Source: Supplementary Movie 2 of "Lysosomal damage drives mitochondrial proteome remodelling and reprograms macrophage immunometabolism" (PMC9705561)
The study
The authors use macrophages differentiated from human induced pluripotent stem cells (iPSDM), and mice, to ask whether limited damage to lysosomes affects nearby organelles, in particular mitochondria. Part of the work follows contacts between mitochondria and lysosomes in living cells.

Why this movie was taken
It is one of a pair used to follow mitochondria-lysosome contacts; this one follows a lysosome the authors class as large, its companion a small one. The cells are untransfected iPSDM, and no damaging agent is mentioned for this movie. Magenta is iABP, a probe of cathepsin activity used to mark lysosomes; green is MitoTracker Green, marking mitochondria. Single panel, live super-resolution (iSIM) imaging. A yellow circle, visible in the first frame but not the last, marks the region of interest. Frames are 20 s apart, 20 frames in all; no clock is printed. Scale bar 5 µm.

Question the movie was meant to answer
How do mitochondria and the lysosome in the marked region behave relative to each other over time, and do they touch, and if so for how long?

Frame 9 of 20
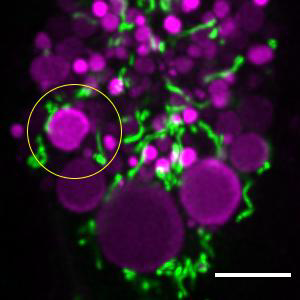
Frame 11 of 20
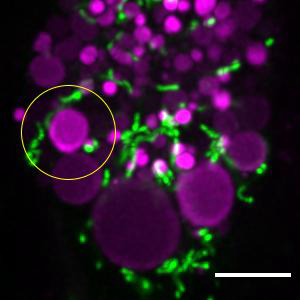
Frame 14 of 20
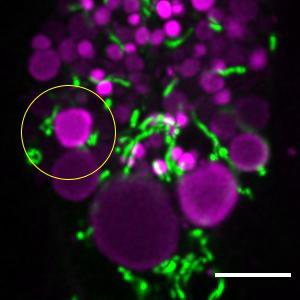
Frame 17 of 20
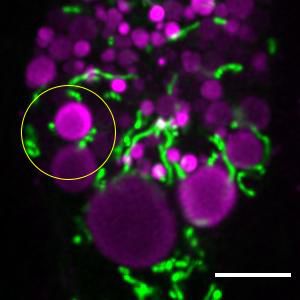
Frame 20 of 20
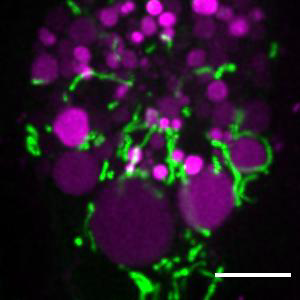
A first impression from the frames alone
Mitochondria gather at one vacuole and come to encircle much of it. Seen: a strand approaches the vacuole around 160-180 s, a cluster abuts its inner side at 200 s, a pale rim appears on its outer side around 240-260 s, and from 280 s a thin mitochondrion follows its top and outer side to the end. The outer arc follows the membrane closely, while strands on the inner side run on past it. The marked lysosome is never enclosed to this extent, and neighbouring vacuoles are not either. Inference: this compartment may have become preferentially attractive through adhesion, local calcium or lipid exchange, or a change in its membrane identity. The pale rim before the sharp one suggests that part of the arc may simply have risen into the plane. An unmarked vacuole therefore shows the most extensive apposition in the field.

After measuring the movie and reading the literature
Mitochondria seem to encircle one macrophage vacuole
In one human macrophage given no damaging agent, one of six measured lysosome-like vacuoles ends up mostly ringed by thread-like mitochondria, but part of that ring probably drifted into the microscope's thin focal plane, so active recruitment to this vacuole is not shown.

This movie has one optical plane and no contact reporter, so neither the depth of the mitochondria nor any attraction can be tested. What follows concerns one vacuole in one cell.

The first reader saw an unmarked vacuole become ringed by thread-like mitochondria. That picture is correct. Visible coverage of its perimeter rises from 0.11-0.18 in frames 1-8 to 0.74-0.90 in frames 16-20. Of six vacuoles measured it is the only one to do so; the highest value on the other five is 0.51. It also ranks first in all nine combinations of threshold and band width, although the absolute figure varies widely.

The ring has two parts. On the inner side strands really travel: a tip approaches in frames 7-8, a cluster forms by 10-11, and a strand later runs along and past the vacuole. The outer arc is different. With gain it is a faint broad smear in frame 8. It narrows from roughly 8.5-10 pixels to 5-6.4 as it brightens, and its centre moves from just inside the outline in frames 9-14 to 0.25-0.35 um outside in frames 16-20. A thread on the slope of a sphere would look like this as it met the imaging plane, and a blurred stub does leave the plane at its upper end. I infer, at about 0.6, that depth supplies most of the arc.

Several results go against that. The arc does not appear everywhere at once: the side brightens in frames 8-9 and the top only in 13-16, as an extending mitochondrion would also do. Its total light grows, the whole field does not sharpen, and nothing is seen there in frames 1-6. Sliding or extension without special attraction is therefore a serious rival.

Attraction itself has little support. The cathepsin signal of the vacuole rises in step with that of the giant one. The gap is approximate because the probe marks the lumen, so contact is neither shown nor excluded on the free side.

Lining of large lysosomes is ordinary in this system: 3 of 7 vacuoles measured in LLOMe-treated Movie 5 reach 0.75-0.83, and Supplementary Fig. 6c and Fig. 4l show the same. The paper crops this vacuole out of Fig. 4b. Earlier live imaging described lysosomes surrounded by the mitochondrial network. What remains new is one example without overexpression or LLOMe. A z-stack time series would settle whether the arc arrives or was there.

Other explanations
1) A mitochondrion extends or slides along the vacuole during the movie without special attraction, the vacuole acting as an obstacle; about 0.27 for the outer arc, and the likely account of the inner strands, which run on past it. For: side-to-top onset, rising light, nothing visible in frames 1-6. Against: broad-to-narrow change and inside-to-outside shift of the arc.
2) Preferential recruitment by adhesion, calcium or lipid exchange, or changed membrane identity; about 0.10. For: 1 of 6 vacuoles, robust in all nine threshold and band settings. Against: after sharpening, the free arc's centre is 0.25-0.35 um outside the luminal edge; half of a mitochondrion's width plus blur accounts for part of that, so contact is neither shown nor ruled out. iABP brightness rises in step with the giant vacuole (76 to 100 and 46 to 60, frames 7-18), so it gives no sign of a change special to this vacuole. No contact reporter, calcium or lipid probe, or Rab perturbation: untested.
3) Bleed-through or iABP rim artefact; about 0.03. Against: the sharp arc is displaced from the magenta edge and joins filaments leaving the vacuole.

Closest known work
Nearest: PMC9705561 itself (opened: passages and figures). Same: mitochondria along much of the outline of enlarged lysosomes (Supplementary Fig. 6c, Fig. 4l). Differs: overexpression or LLOMe. Left as new: one untransfected cell without LLOMe in which visible coverage of one vacuole rises over the movie, cause unresolved.
PMC5670236 (opened, passages): live SIM in U2OS; some lysosomes surrounded and trapped within the mitochondrial network, interactions up to 13 min. Same: surrounding by mitochondria. Differs: cell type; passages read describe no progressive ring around a vacuole.
PMC10336010 (opened, passages): hypoxic megamitochondria engulf lysosomes in HeLa. Differs: the lysosome ends up inside a swollen mitochondrion.
PMC7985376 (opened, passages): contacts in human neurons average 88 s and are prolonged in mutant GBA1; no encirclement in passages read.
PMC7371716 (opened, abstract and introduction passages): mitochondria recruited to ER-late endosome contacts; a possible mechanism, untested here.

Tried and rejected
Claim withdrawn: that the outer arc appears over its whole angle at once; sector onset shows side first, top later. Claim corrected: first-pass Movie 5 coverage used first-frame radii that were too small, which exaggerated its early rise (a check versus 39). Edge tracing drifted onto neighbours, replaced by circles and half-maximum edges on the free side. Pixel overlap, the paper's criterion, was tried but depends too much on fitted radius. Whole-field refocusing rejected: sharpness does not rise. Movie 1 offers no large vacuoles. Searches on phagosome, vacuole, PIKfyve and contact terms gave no closer match.

